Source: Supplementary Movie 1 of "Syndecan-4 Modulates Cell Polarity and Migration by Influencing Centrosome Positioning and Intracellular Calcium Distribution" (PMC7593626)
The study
The authors reduce syndecan-4, a cell-surface proteoglycan, in cultured C2C12 mouse myoblasts using shRNA, and compare movement, polarity, actin and calcium with control cells.

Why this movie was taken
It shows the non-transfected C2C12 cells, a control; other movies show scrambled-shRNA and two knockdown lines. Cells were grown in a two-well silicone insert that leaves a 500 µm cell-free gap, kept 24 h in serum-reduced medium to suppress division, and filmed after the insert was removed. Single greyscale panel; the bright spots are nuclei stained with Hoechst 33342, and cell bodies are not labelled. Operetta imaging system, 20× objective, 37°C, 5% CO2. Images every 20 min for 8 h; 1 s of movie is 1 h. The last frame is labelled 8h. The file has more frames than this interval would give, which is not explained. No scale bar is visible in the two frames seen. The uneven background is not explained.

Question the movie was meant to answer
How do the nuclei of untreated myoblasts change position over 8 h next to a cell-free gap?

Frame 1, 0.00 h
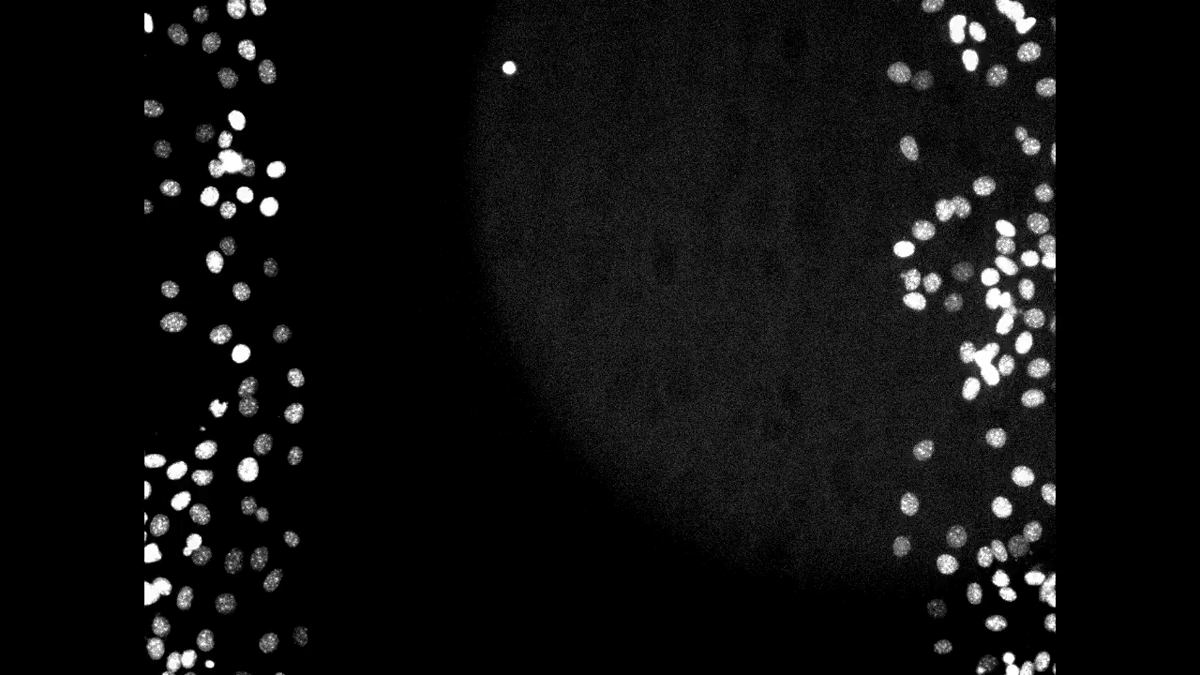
These are C2C12 myoblasts, mouse muscle precursors, in two sheets facing each other across the strip the silicone insert kept bare. Hoechst binds DNA, so only nuclei are visible; the bright specks inside many of them are probably chromocentres, the clustered AT-rich heterochromatin typical of mouse cells.

A myoblast next to free space normally polarises toward it: Rac-driven actin pushes out a lamellipodium, new adhesions grip the substrate, and actomyosin pulls the cell body and nucleus forward. In other work, syndecan-4 binds matrix such as fibronectin and, together with integrins, helps regulate adhesions and Rac activity. These untreated cells still have it, so their nuclear movement sets the baseline for the knockdown lines. Serum reduction should limit division, so that gap filling mostly reflects migration.

At the start, the gap is essentially empty and both fronts are loose, with separate oval nuclei leading denser groups behind. Most nuclei look like intact interphase nuclei. Some are compact and very bright, perhaps condensed, overlapping or simply more heavily stained. The lone small, uniformly bright body in the gap is possibly a detached or dying cell. Protrusions and cell contacts are unlabelled, so polarity cannot yet be judged.

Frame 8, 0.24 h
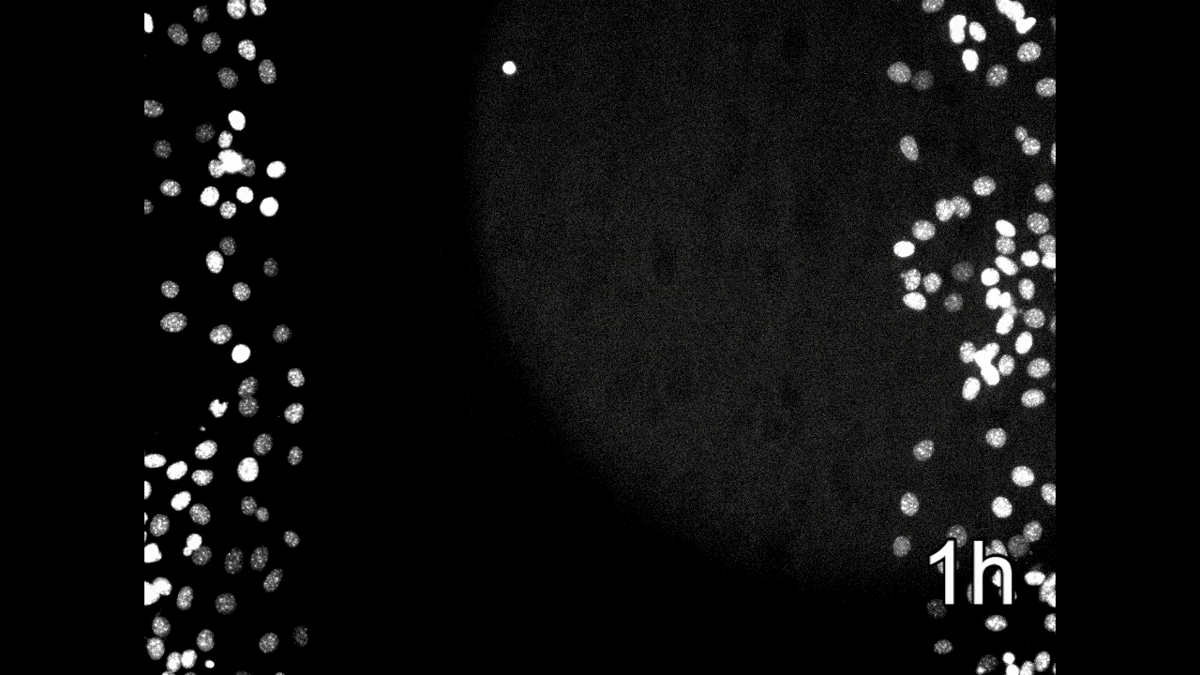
The myoblasts show no measurable movement here: every nucleus I can follow on both fronts keeps its position, orientation and chromocentre pattern, and the gap stays empty. The "1h" caption fades in over an unchanged field, so it probably marks the first hour of the movie rather than a full hour of stillness.

With images taken every 20 min, these are most likely repeats of one exposure, so the stillness says nothing about how motile the cells are. It cannot show whether cells at the edge have begun to polarise. Lamellipodia and new adhesions could form before a nucleus shifts, and neither is labelled. The lone bright body in the gap is also unchanged, so whether it is attached or loose remains open.

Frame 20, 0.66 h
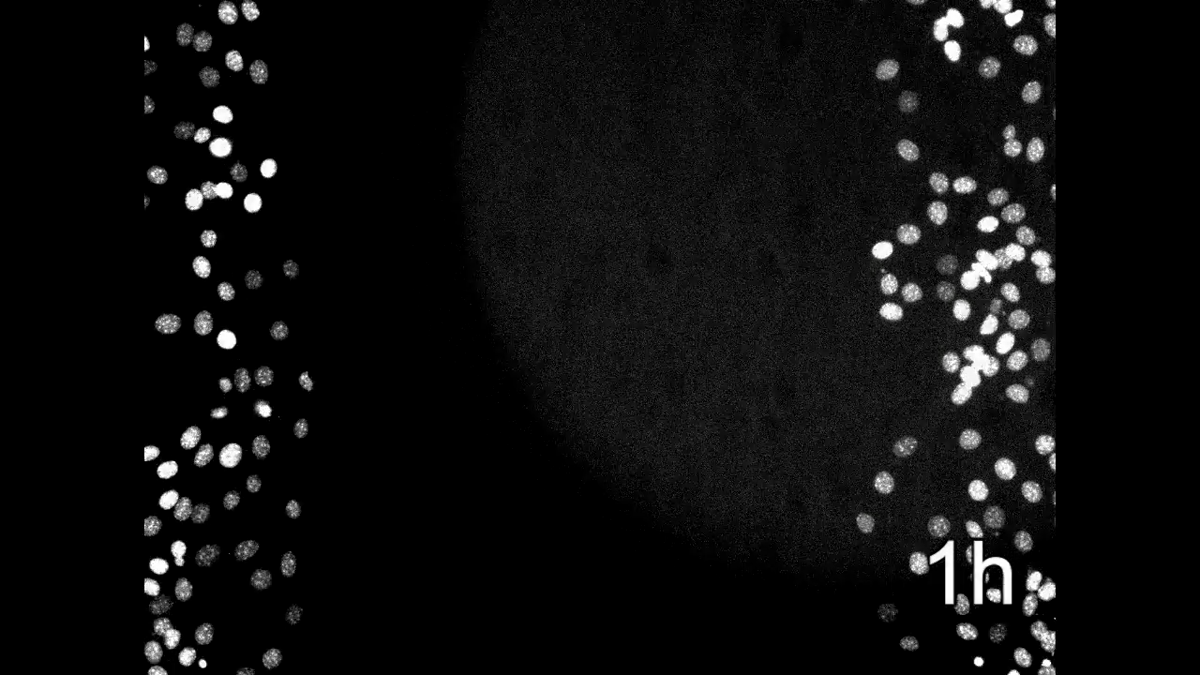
The myoblasts are now moving, and the leading cells appear to be advancing into the free space. Many nuclei on both sides shift the same way, probably stage drift, so only movement relative to neighbours counts. Several edge nuclei on each front pull ahead of those behind and the gap narrows slightly, as expected if lamellipodia and contractility are carrying cell bodies forward. Nuclei in the rear also rearrange, so motion is not confined to the edge.

Just behind one front, an irregular bright body has separated into two short bars, then two small nuclei, most likely anaphase and early daughter nuclei. A nearby edge nucleus became compact and bright, either entering mitosis or condensing in death. Serum reduction therefore limited division without abolishing it, so nuclear number can rise through more than migration.

The lone bright body in the gap has vanished, which favours a loosely attached or floating dying cell over a migrating myoblast.

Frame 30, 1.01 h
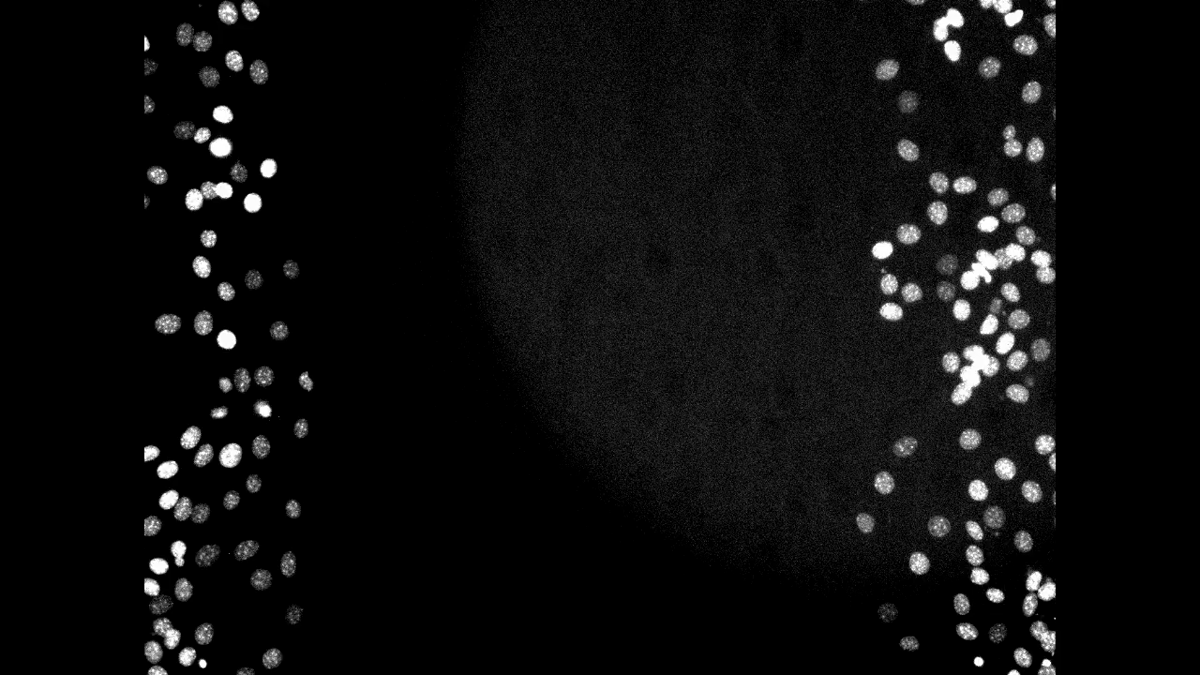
The myoblasts show no visible change over this interval. Nuclei on both fronts keep their positions, orientations and chromocentre patterns, and the gap stays empty of nuclei. The nuclei that become visible behind one front were already there under the fading caption, so they are neither new arrivals nor daughters.

This is most likely a held exposure rather than a pause in migration. The same cells were shifting and rearranging just before, and living nuclei would be expected to drift or turn at least slightly in 20 min. The interval falls inside one image period, between two of the 20 min exposures, so it carries no information about how fast the cells are moving.

The compact, bright edge nucleus is also unchanged, so mitotic entry and death both remain possible. Protrusion or adhesion turnover at the fronts cannot be judged from Hoechst.

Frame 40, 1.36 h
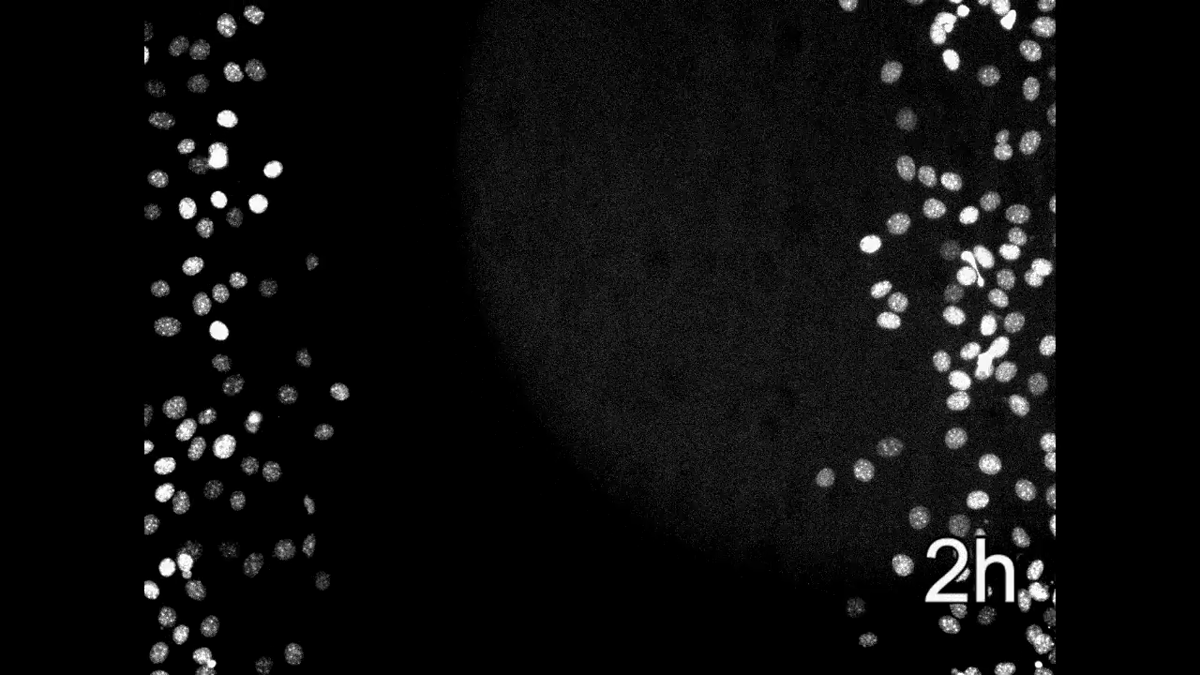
The myoblasts are advancing into the gap from both sides, and because the two fronts move toward each other, stage drift cannot explain it. Leading nuclei travel farthest, one of them probably two to three nuclear lengths, while many rear nuclei move little or in mixed directions. This fits edge cells steering by free space on one side while crowded cells behind lack a clear direction. Leaders also separate from followers and some move obliquely, so these cells behave more like loosely linked individuals than a tight epithelial sheet. Rac-driven protrusion and actomyosin pulling probably underlie this, but neither is labelled.

Behind one front, a bright body has become a narrow rod with a swollen end and persists across both new exposures. It could be condensed chromosomes seen edge-on, a squeezed nucleus or a dying cell; I see no clear daughter separation.

On the opposite front, the compact, bright edge nucleus first rounds up and then becomes two-lobed, which leans toward mitosis although two overlapping nuclei could look alike.

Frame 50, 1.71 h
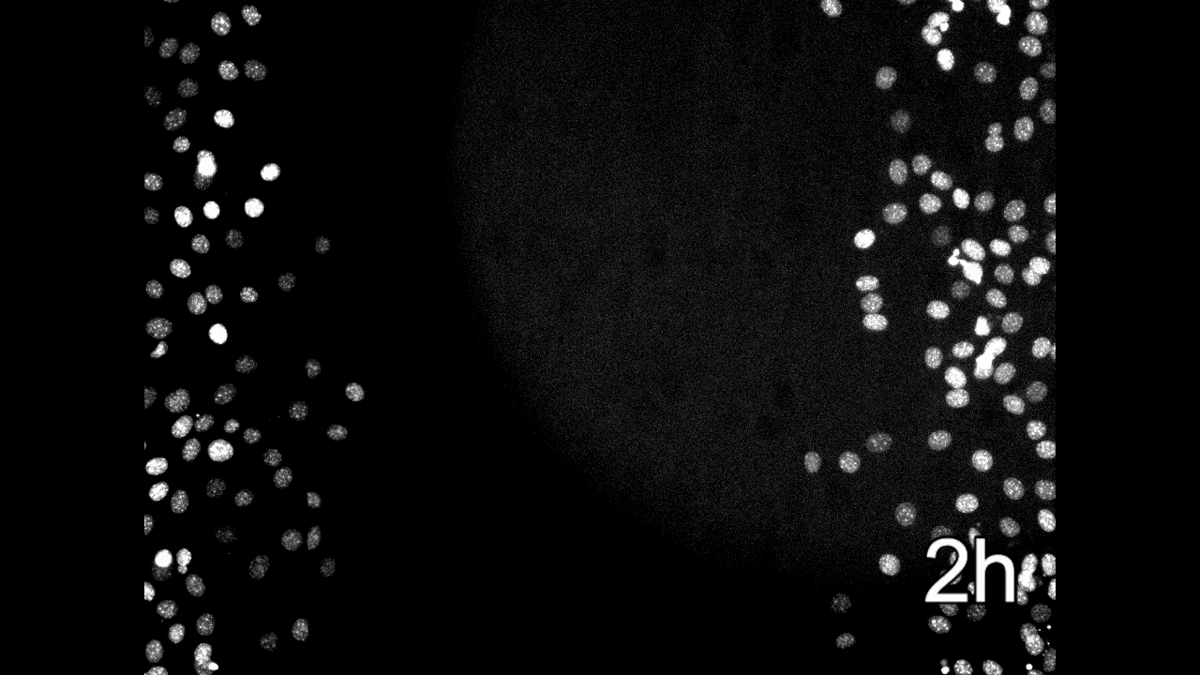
The myoblasts keep closing the gap, now in one new exposure after a hold. Leaders on both fronts typically advance a quarter to two-thirds of a nuclear length, while nuclei deeper in the sheets move little or drift the other way. The advance is uneven: two very bright edge nuclei on one front barely move while dimmer neighbours push ahead, so open space alone does not set each cell's pace. They could be less motile, still polarising or unhealthy.

On the opposite front, three nuclei grouped as a triangle now form a row along the edge because the rear one caught up, so followers advance too.

The two-lobed compact nucleus has become two small, separate nuclei carrying nearly equal Hoechst signal that together roughly match the parent body. They are most likely daughters, a second division despite reduced serum.

The rod-like body has become small bright beads beside an irregular mass, without paired daughters. This favours nuclear fragmentation in a dying cell over mitosis, although overlap with the adjacent nucleus confuses the outline. A nearby oval nucleus looks smaller and angular but no brighter, so deformation or overlap is as likely as condensation.

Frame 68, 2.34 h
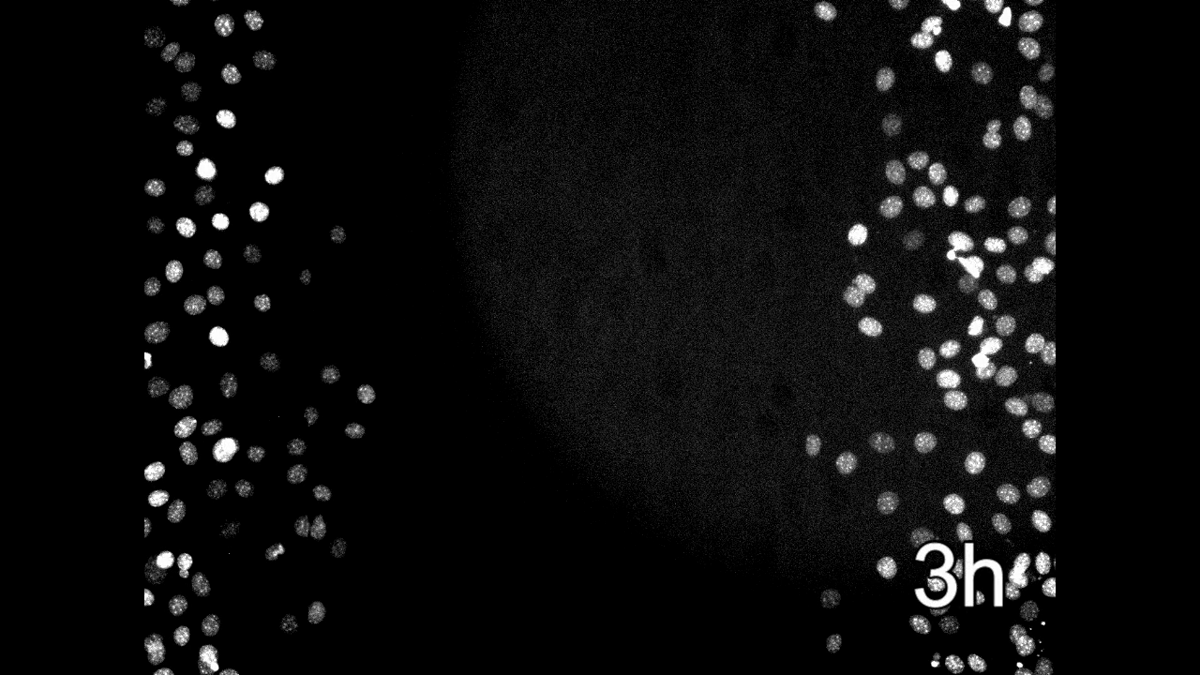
The myoblasts go on closing the gap, again in one new exposure, but the two fronts now behave differently. On one front most leaders advance half to one nuclear length while the rear barely shifts. On the other, the foremost nucleus slides along the edge while some followers move forward. In the row of three nuclei, the middle one pushes ahead and overlaps its neighbour. Leadership therefore looks temporary, probably because each cell repolarises its own protrusions; these are unlabelled.

On the advancing front, a dim, speckled edge nucleus has become a small, bright, slightly two-lobed bar. This is most likely chromosomes condensed for mitosis, since a mitotic transition fits within about 20 min; death is possible until daughters appear. The pair of nuclei beside it came together from separate positions, so they are not daughters.

The irregular body on the opposite front keeps one bead on a thin strand, still favouring a damaged or dying nucleus over division. Nearby, a bright elongated mass partly resolves into several nuclei, so overlap explains at least some of its brightness.

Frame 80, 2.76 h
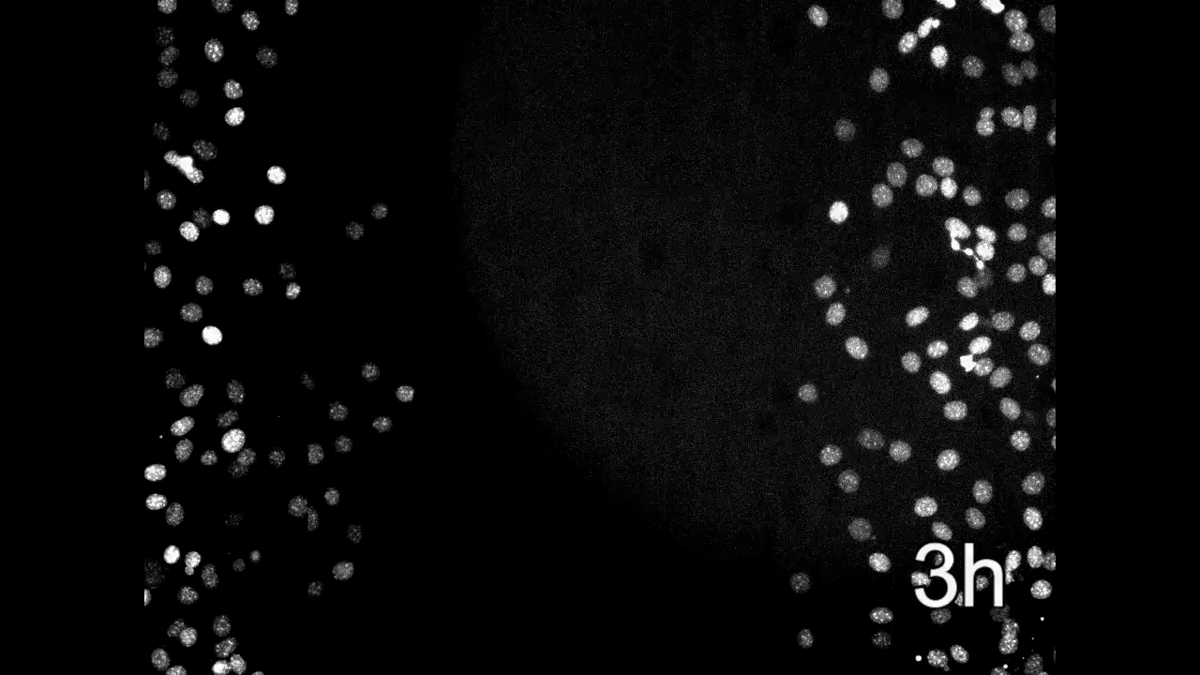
The myoblasts now advance on both fronts, and the gap narrows over two new exposures separated by a hold. Several leaders gain about two nuclear lengths while cells behind them move much less, so the fronts spread into loose single cells. Direction still varies: on one front a leader travels mainly along the edge, and two touching leaders part. Such separation would be expected if each cell steers by its own protrusions, perhaps helped by contact inhibition of locomotion; neither is labelled. The two very bright nuclei on the opposite front still lag, but a similarly bright one across the gap advances, so bright staining alone does not mark immobile cells.

The suspected mitotic bar first becomes a compact body with a dim partner, then two small bodies. One is larger and dimmer, the other smaller and brighter, but their total Hoechst signals are similar, so they are probably daughter nuclei at slightly different stages of decondensation or tilt. A dying cell passing a neighbour remains a weaker alternative.

The irregular body now looks like beads on a thread beside an intact nucleus, so overlap explained part of the mass. Fragmented chromatin stretched by moving cells is likely, though a chromatin bridge remains possible.

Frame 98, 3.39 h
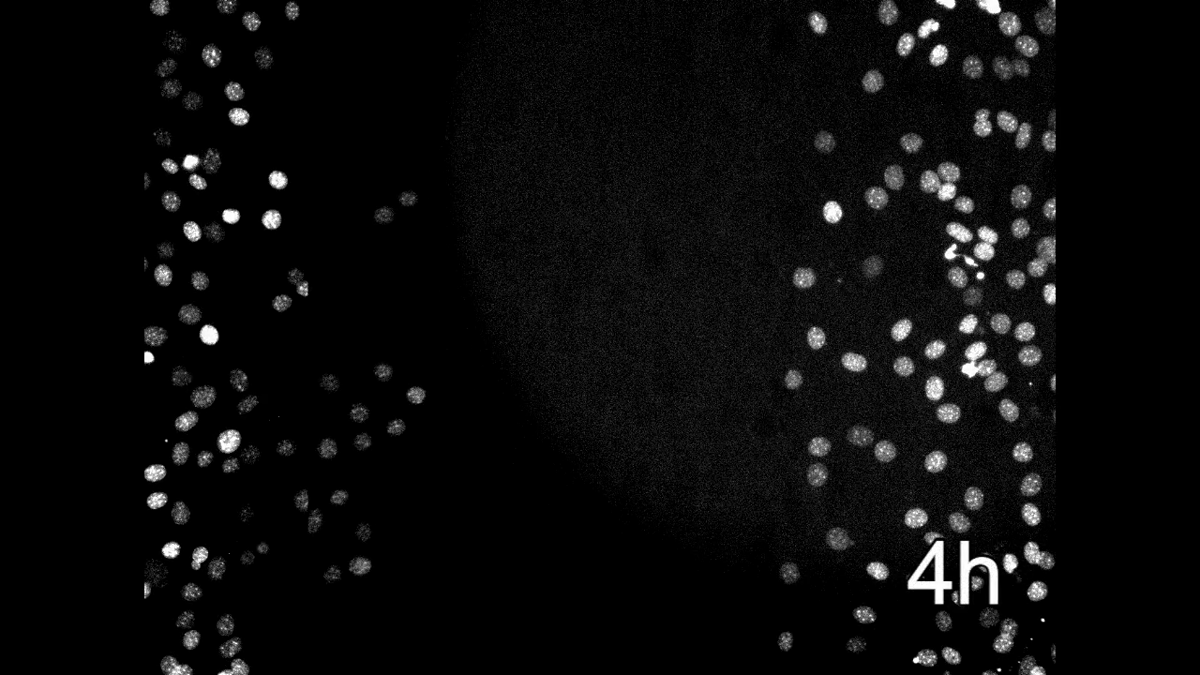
The myoblasts on both fronts step into the gap again in one new exposure. Leaders still typically gain more ground than cells behind them, but some followers match or exceed them. On one front, a rear nucleus covers over one nuclear length and draws level with a leader that moved far less. Nearby, two close edge nuclei part, one going into the gap and the other mainly along the edge. On the opposite front, two foremost nuclei advance side by side, keeping their spacing. Cells can therefore travel together or split, as expected if each is driven by its own protrusions with only weak or transient contacts; neither is labelled. A very bright edge nucleus still lags.

The two bodies left by the suspected mitotic bar persist as small, dim, similar nuclei side by side, which further favours daughters.

The beaded thread has broken into separate pieces while adjacent nuclei stay intact, which further favours fragmented chromatin from a dying cell, though a snapped chromatin bridge is possible. Across the gap, an elongated bright mass resolves into three nuclei, so it was an overlap. Straight-cut nuclei there probably lie on an image seam and are not fragments.

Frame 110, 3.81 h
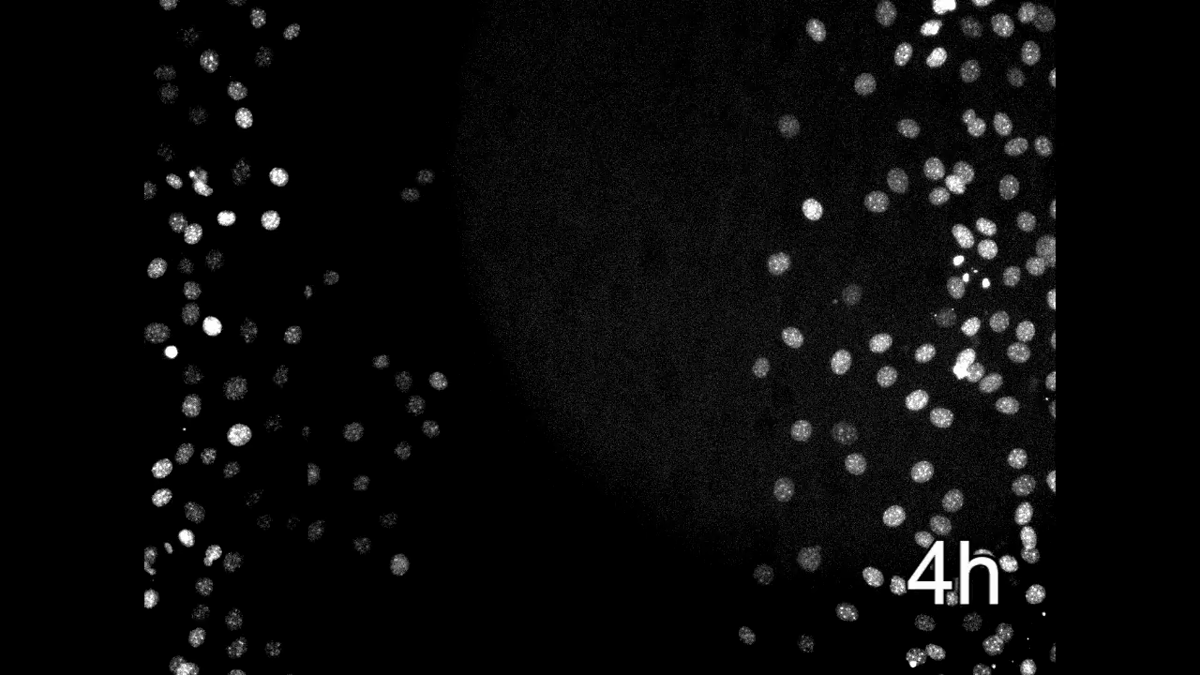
The myoblasts keep migrating into the gap on both fronts over two new exposures, and edge cells again outpace those behind: many leaders gain about one to two nuclear lengths. Free space still does not set each cell's pace. In one leading cluster a front nucleus stalls while several followers draw level or pass it, one probably by more than two lengths, as if its cell lost its protrusion or was repolarising. Elsewhere two closely spaced nuclei travel together but swing obliquely, while a touching pair on the opposite front separates. Two very bright nuclei remain almost stationary.

In the rear, a large dim nucleus appears to become a ragged bright bar, then smaller separate bodies. This sequence suggests a metaphase plate and chromosome separation, but the field edge makes pairing uncertain.

The broken thread's pieces are now compact, rounded beads, as expected of apoptotic chromatin, making a snapped chromatin bridge less likely. The angular bright mass nearby changes little, arguing against a rapidly progressing mitosis.

